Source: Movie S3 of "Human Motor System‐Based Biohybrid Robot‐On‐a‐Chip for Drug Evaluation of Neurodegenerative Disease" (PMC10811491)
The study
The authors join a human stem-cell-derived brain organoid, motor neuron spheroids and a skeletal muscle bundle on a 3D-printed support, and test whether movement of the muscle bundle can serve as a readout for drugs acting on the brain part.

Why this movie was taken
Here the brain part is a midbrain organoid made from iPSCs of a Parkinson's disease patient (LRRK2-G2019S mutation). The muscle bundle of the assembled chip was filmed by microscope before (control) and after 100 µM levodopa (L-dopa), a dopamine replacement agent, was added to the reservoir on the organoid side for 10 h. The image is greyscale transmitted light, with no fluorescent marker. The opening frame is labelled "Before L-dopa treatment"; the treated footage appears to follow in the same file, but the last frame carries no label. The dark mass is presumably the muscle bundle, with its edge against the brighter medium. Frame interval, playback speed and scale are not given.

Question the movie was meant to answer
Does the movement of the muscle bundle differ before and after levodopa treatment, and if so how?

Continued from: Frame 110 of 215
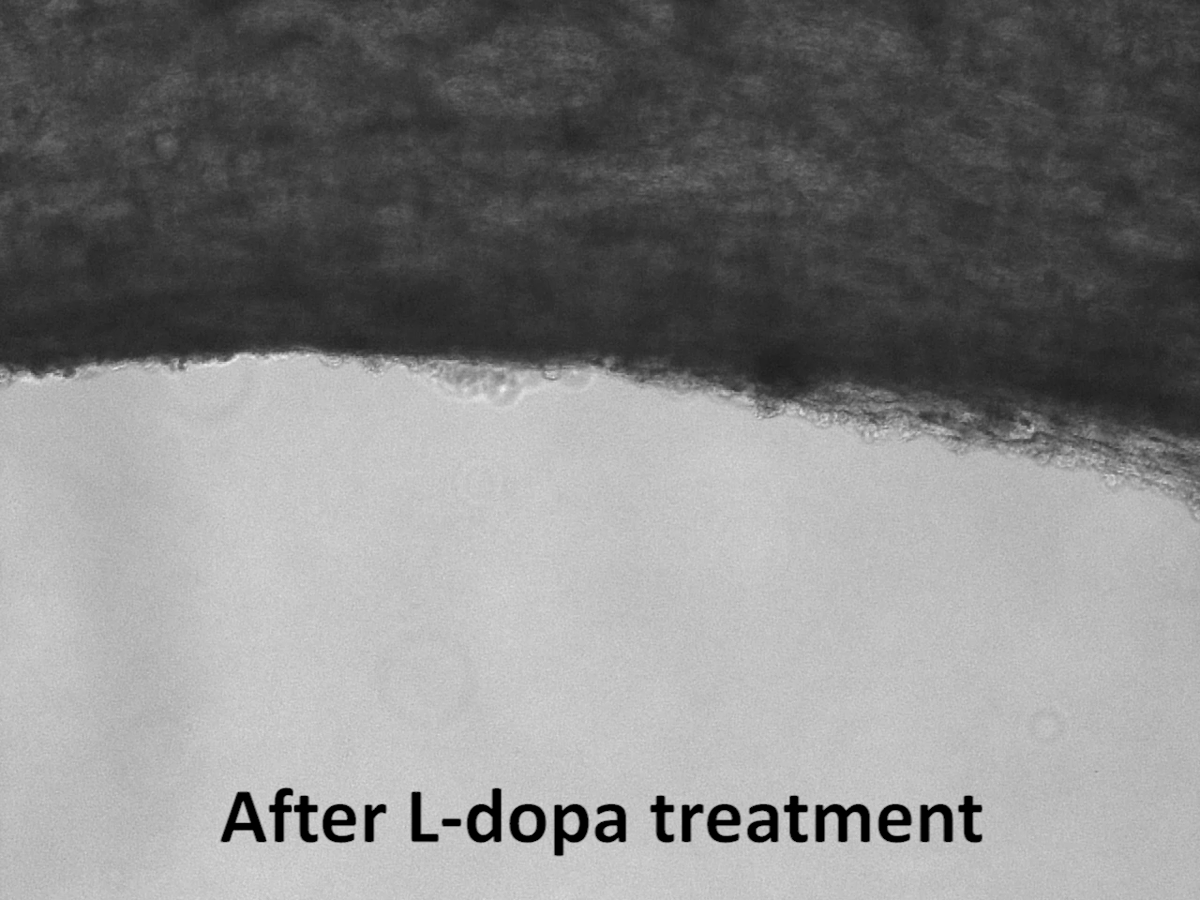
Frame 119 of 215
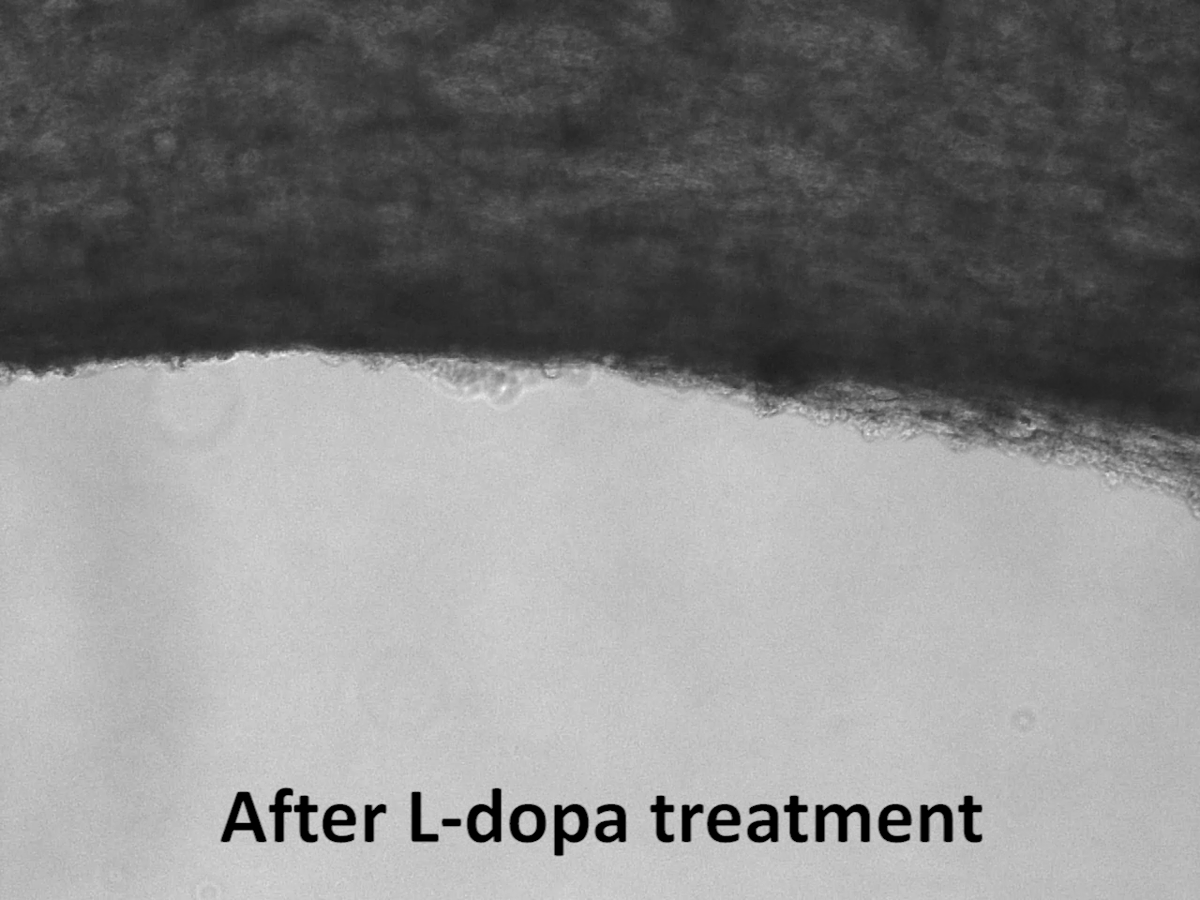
The treated muscle bundle appears to twitch once and relax, the first pull-and-release cycle seen in this movie. By frame 115 the fibrous margin, its attached cells and the deeper texture have all slipped slightly in one direction, mainly along the bundle, and by frame 116 they are back. A loose particle in the medium keeps its gradual drift without an obvious matching jump, so this is tissue motion rather than a shift of the stage.

Because surface and interior move together, many myotubes probably fired nearly synchronously, or a strong group elsewhere pulled this stretch. Calcium release would let myosin pull on actin; calcium reuptake and elastic recoil against the anchors would then restore the resting position, as the unchanged margin by frame 119 suggests.

Such a brief shared pull fits a burst from the motor neurons, perhaps favoured by dopamine made from levodopa, but spontaneous muscle firing would look alike. One small twitch cannot yet establish a drug effect.

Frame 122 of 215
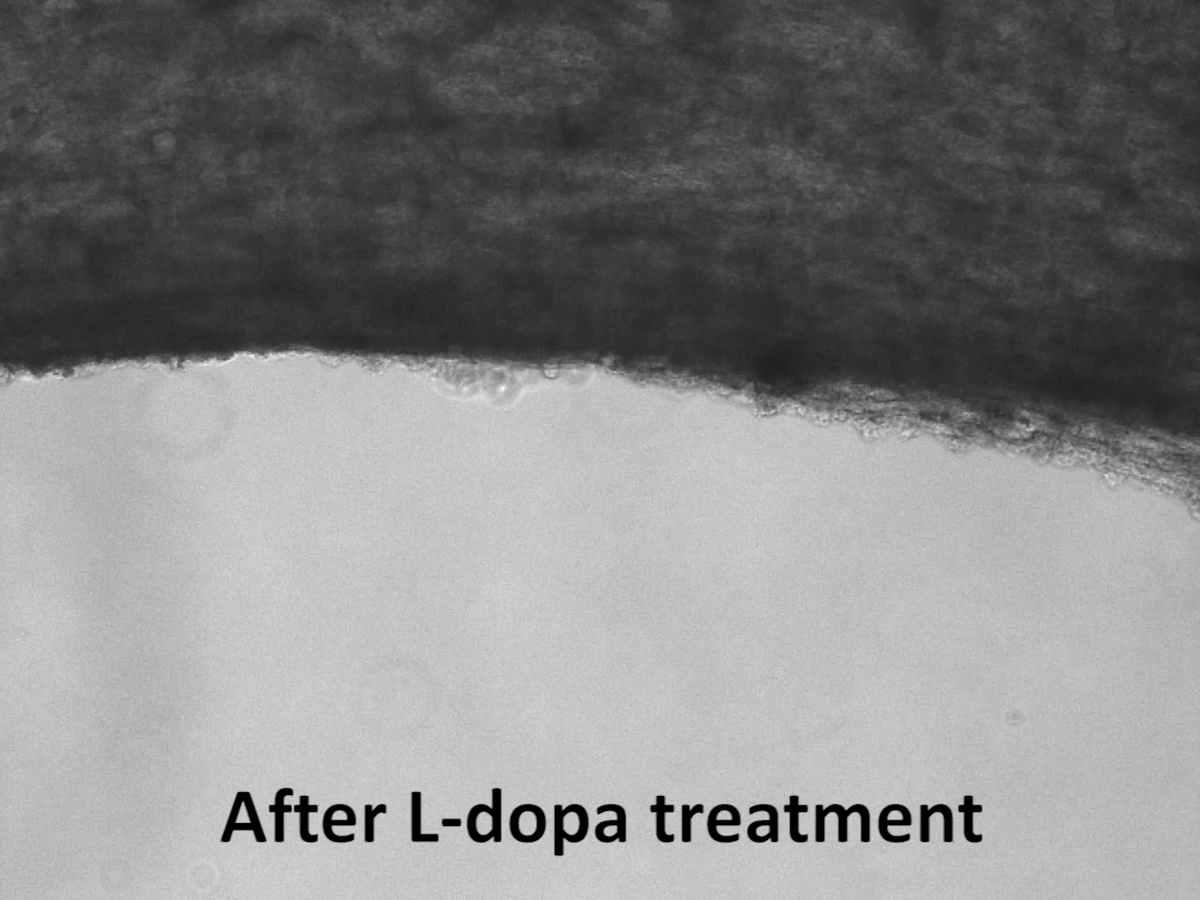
The treated muscle bundle twitches again, about three times more strongly than at the first event. By frame 121 its margin, attached cells and deeper texture have slipped together along the bundle and almost as far outward toward the medium, and by frame 122 they are almost exactly back. A particle near the margin is tugged outward by about half as much and returns, as fluid pushed by the bundle would be, so the tissue moved rather than the stage.

The tissue does not slide as a rigid block. One end of this stretch moves nearly twice as far as the other, so it shortens by roughly 0.7% along its length, and the margin travels further than the interior. Myotubes within the view are therefore probably contracting, not merely being dragged, while the overall slide suggests uneven pull or anchorage beyond it. The near-complete return suggests that cross-bridges detach as calcium is taken back up, leaving elastic matrix to restore the resting position.

Recurring motor neuron bursts, possibly enhanced by dopamine made from levodopa, would explain this, but so would spontaneous myotube firing. Still, no comparable event occurred in the much longer baseline, so the contrast is beginning to favour more movement after treatment.

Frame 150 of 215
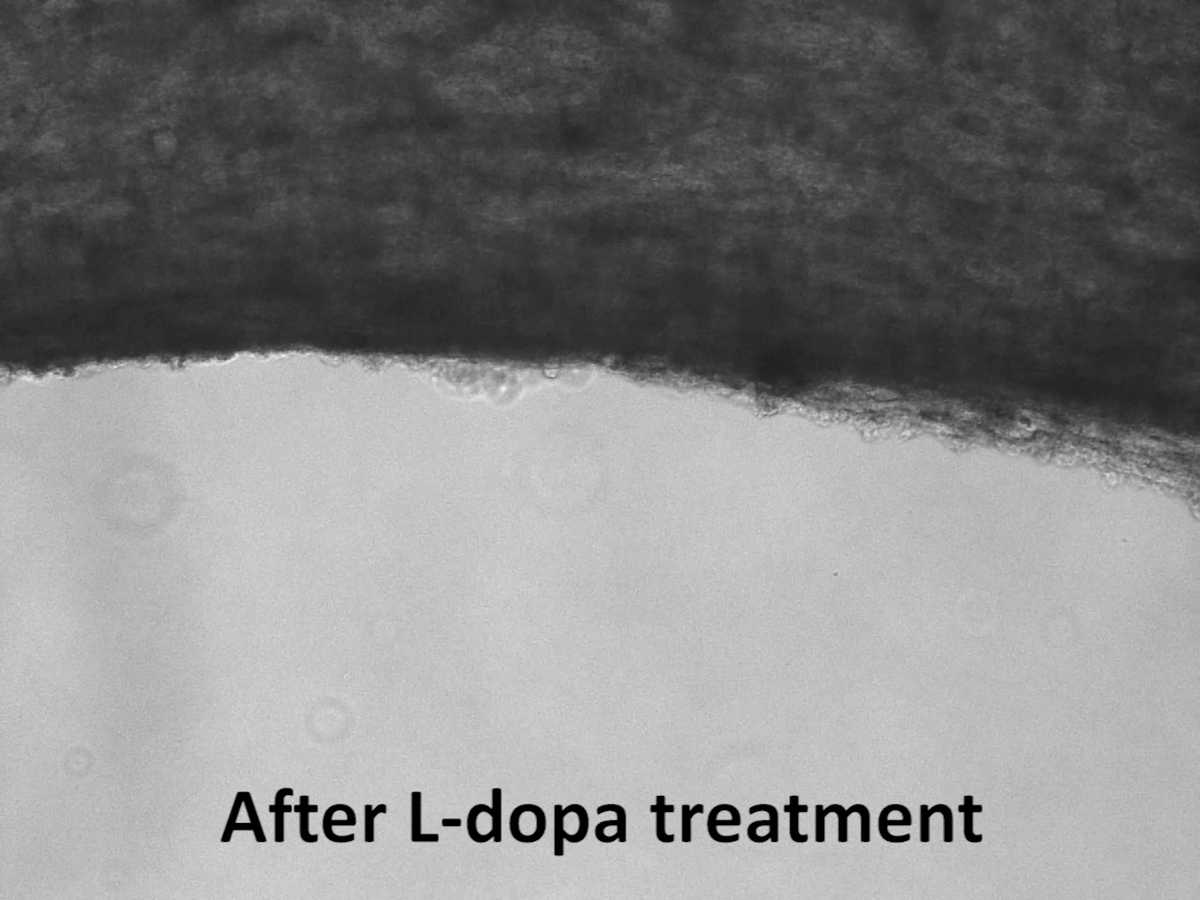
The treated muscle bundle now twitches in an even rhythm, with four more pull-and-release events near frames 128, 134, 141 and 148. In each, its fibrous margin, attached cells and deeper texture slip together along the bundle and outward, then return, and the tissue is at rest again at frame 150. The shifts near 134 and 141 match the strong one at 121, while those near 128 and 148 are only about a quarter as large, either because they are weaker or because the image caught them partway. At frame 133 the margin is smeared, as expected if the pull is fast enough to blur one exposure.

The direction repeats each time and the tissue again shortens along its length, which suggests that much the same myotubes are recruited and pull against the same anchors. Recovery without a lasting shift indicates discrete contractions rather than a build-up of tone, with calcium probably cleared after each one. Spacing of six to seven frames, kept since the first twitch at 115, points to a regular pacemaker.

This strengthens the before–after contrast and fits rhythmic motor neuron bursts after levodopa. Without blocking neuromuscular transmission, however, muscle pacing itself remains possible, and an untreated 10 h control is missing here.

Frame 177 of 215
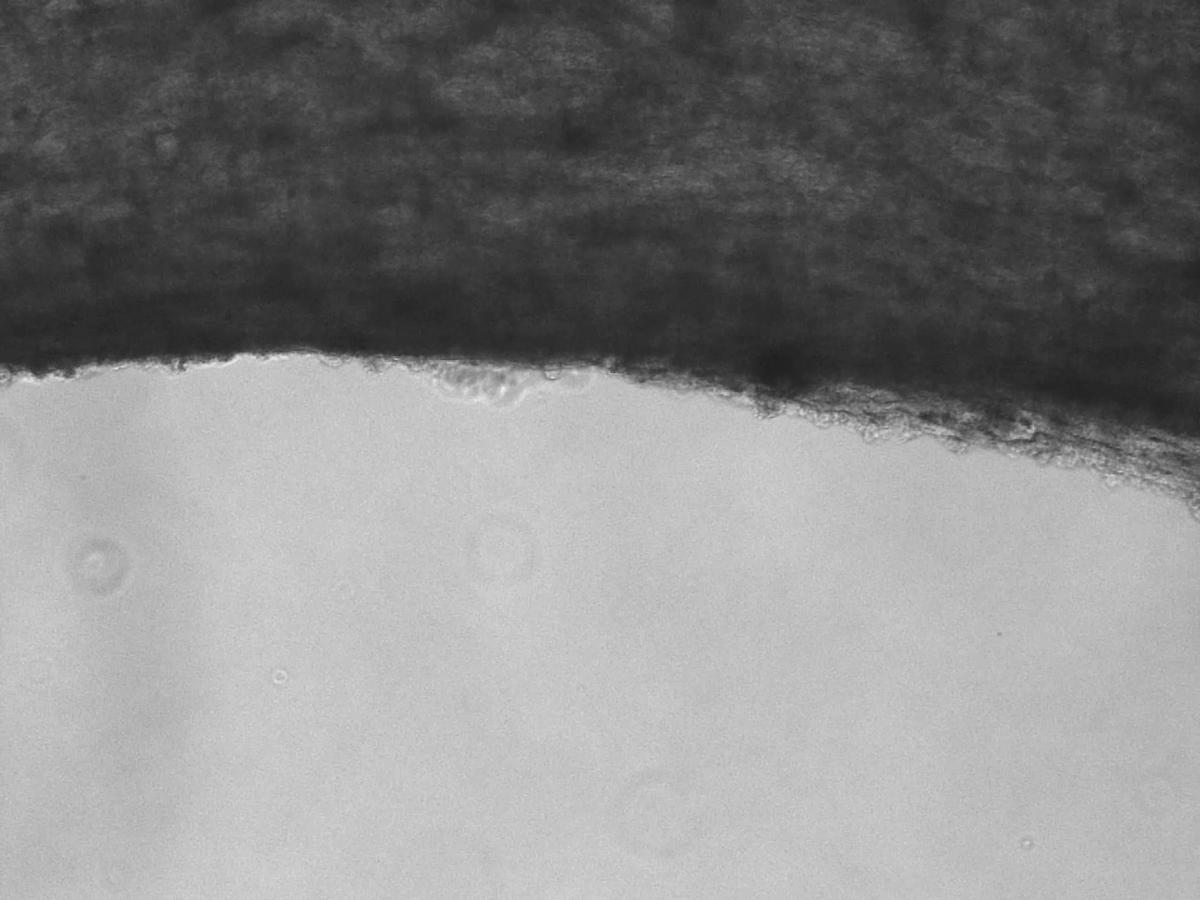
The treated muscle bundle keeps its rhythm without a missed beat, twitching near frames 154, 160, 168 and 174. Each time its fibrous margin, attached cells and deeper texture slide together along the bundle and outward, then recover, and the tissue is at rest at frame 177. The caption has gone, but the same particles keep drifting gradually, so this is still the levodopa recording.

The pulls near 154, 160 and 174 are as large as any so far and shorten this stretch by about 0.6–0.7%; the one near 168 looks about a third as large. The repeated direction and size suggest that a stable group of myotubes drives each event, whether its trigger is neural or intrinsic to the muscle. Full recovery after ten twitches argues against lasting contracture, visible slippage at the anchors or early fatigue.

The spacing stays at six to eight frames, so a steady pacemaker now looks more likely than irregular firing. A bursting motor neuron network could set such a beat, but myotubes can also contract spontaneously without nerve input (PMC5760720). Recurrence supports more movement after treatment, but pacing by the organoid remains unproven.

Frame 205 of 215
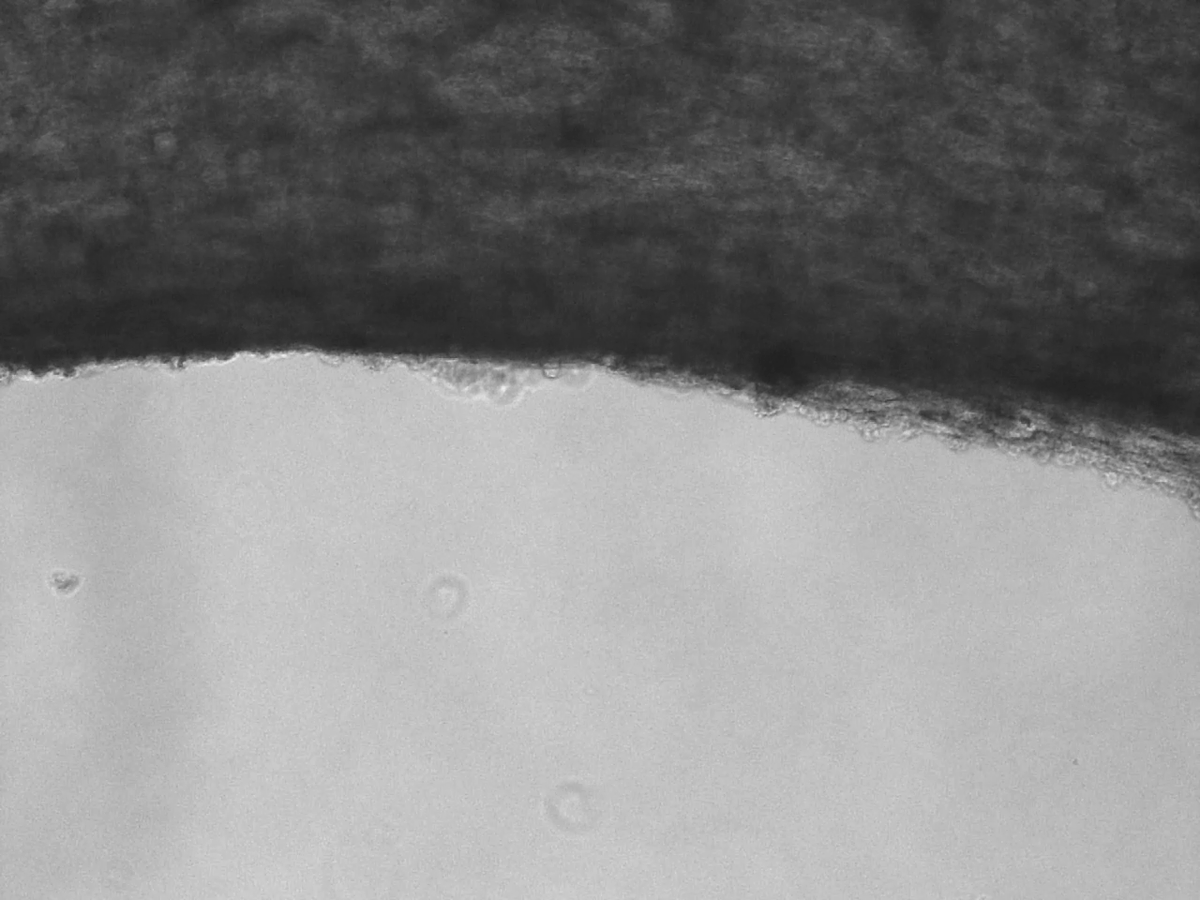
The treated muscle bundle twitches four more times, near frames 182, 188, 194 and 202, and relaxes fully after each. The fibrous margin, its attached cells and the deeper texture slip along the bundle and toward the medium as before, and are at rest again by frame 205, while loose particles away from the bundle keep their own drift. At frame 196 the tissue is just finishing its recovery from the twitch near 194.

The captured shifts rise across this stretch, from about half of the largest earlier pulls near 182 to more than three quarters near 202. Fixed images may catch each beat at a different phase, so this need not mean stronger contractions, but it gives no sign of fatigue or loss of recoil. The unchanged direction suggests that the same myotubes are still recruited.

The spacing remains six to eight frames, so the beat has now held through fourteen twitches since the first. Repeated recovery argues for pulses of calcium rather than sustained tone. Motor neuron bursts favoured by levodopa-derived dopamine remain plausible, as does intrinsic muscle pacing; the movie shows the change in movement, not its source.

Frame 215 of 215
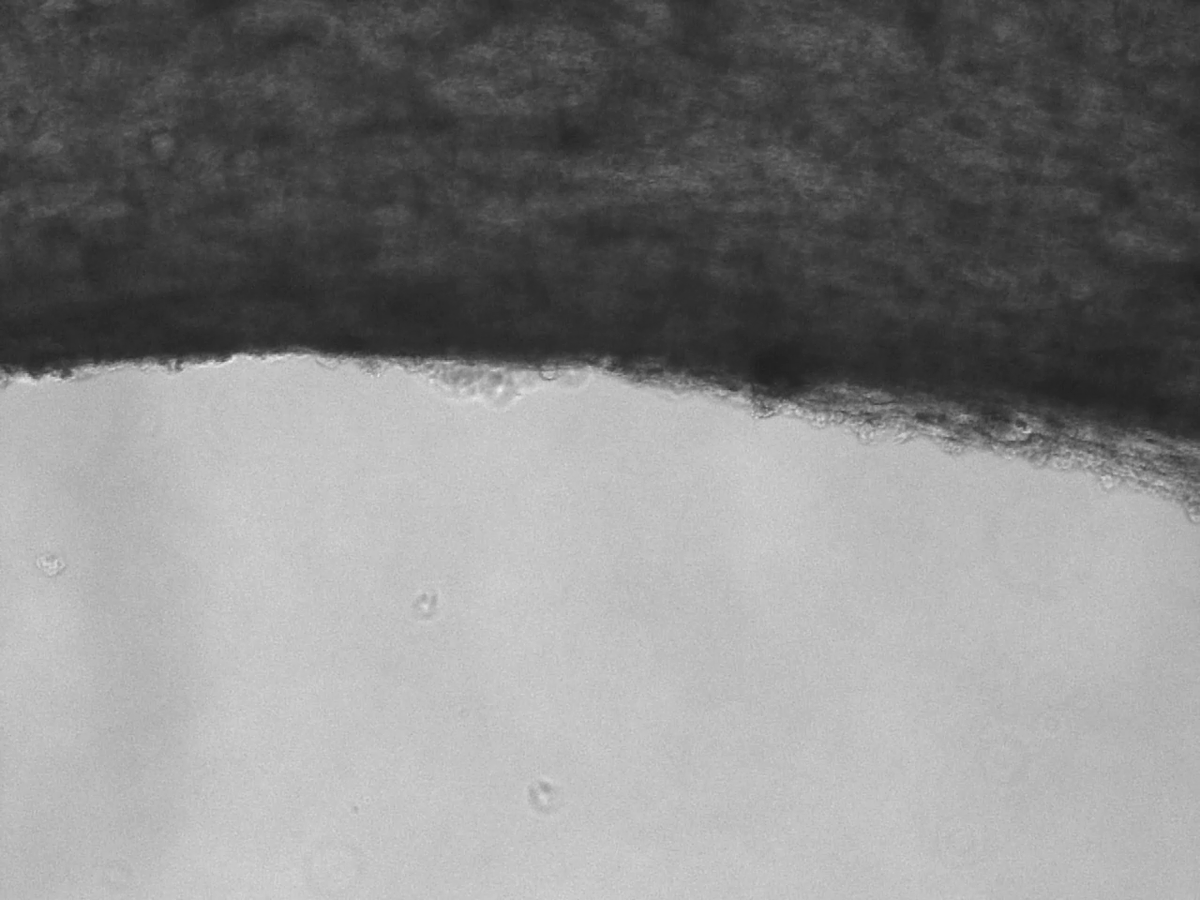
The treated muscle bundle twitches twice more. Near frame 209 its margin, attached cells and deeper texture slip along the bundle and slightly outward, as in earlier events. They are back by frame 211, then displaced the same way again at frame 215, where the file ends before recovery is seen. Both shifts are small, like the weaker ones seen before. The loose particles keep to their gradual drift, so the tissue moved rather than the stage.

The return after about six frames keeps the beat that began at frame 115. All sixteen twitches fit one rhythm of about 6.7 frames, which points to repeated activation of the same myotubes by a steady pacemaker, with calcium cleared between pulses.

Sixteen twitches after levodopa, against none before, answer the question descriptively: movement increased, from rest to a regular beat. Dopamine-enhanced motor neuron drive is a plausible cause. With what seem to be different views and no vehicle control or neuromuscular block here, however, time in culture, viewing position or intrinsic muscle pacing could also explain it.

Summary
The chip is a small human motor pathway. A midbrain organoid should tune motor neurons, whose acetylcholine makes myotubes depolarise, release calcium and shorten; only the muscle appears to be in view. In other work, LRRK2-G2019S midbrain organoids contain fewer and simpler dopamine neurons (PMC6450999). In the untreated recording (frames 1 to 109), the bundle stayed at rest. Its margin, attached cells and deeper texture held their places apart from a tiny wobble that a loose particle partly shared, so passive tension apparently balanced the anchors. At frame 110 a separate recording begins, captioned as after levodopa, with a different view of the bundle. In it, the margin and deeper tissue slip together along the bundle and outward sixteen times, from frame 115 to frame 215, at an even spacing of about 6.7 frames. All but the last, where the file ends, were seen to recover, which fits brief calcium pulses followed by reuptake and elastic recoil. Levodopa converted to dopamine may have raised motor neuron drive, but the movie does not show any step upstream of the muscle.

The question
Yes, movement differs: no twitch occurred before treatment, and sixteen regular ones were seen after it. The largest moved the margin by about 2% of the field width, several times more than the baseline wobble. The clearest evidence is stillness through frames 1–109, then displacement and return at 121–122, 141–142 and 202–203. Many file frames repeat the previous image, yet every beat was caught after treatment, so a similar rhythm would hardly have been missed before it; much weaker or rarer twitches could have been. The movie answers the descriptive question clearly but the causal one only partly. The views seem to differ, and only one bundle is shown, without vehicle, healthy-organoid or neuromuscular-block controls. Levodopa acting through the organoid is plausible; time in culture or intrinsic muscle pacing is not excluded. Without scale or frame interval, true amplitude and rate remain unknown.

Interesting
First, the tissue shortens within the view rather than only being dragged. In the largest twitches one end moves nearly twice as far as the other, so the stretch shortens by about 0.6–0.7%, and the margin travels further than the interior. The same direction each time suggests the same myotubes and anchors. I am fairly sure of the shortening, less of where the strongest fibres lie. Calcium imaging along the whole bundle, with displacement mapping, would locate them.

Second, the beat is steady and never skips, suggesting a pacemaker in neurons or muscle. The rhythm is well supported; its source is not. In other cultures, innervated myotubes stop contracting when acetylcholine receptors are blocked with tubocurarine (PMC7909653), while human myotubes can also contract without nerves (PMC5760720). Tubocurarine here would separate the two, and cutting the organoid connection would test its role. The apparent size of the twitches varies up to fourfold, perhaps because images catch different phases; faster filming would tell.

Third, rounded cells stay on the margin in both recordings and ride through the twitches. They could be unfused myoblasts, other cells or dying cells, firmly attached to the matrix. Attachment is clear, identity a guess. Viability dyes with desmin and myogenin staining would identify them.

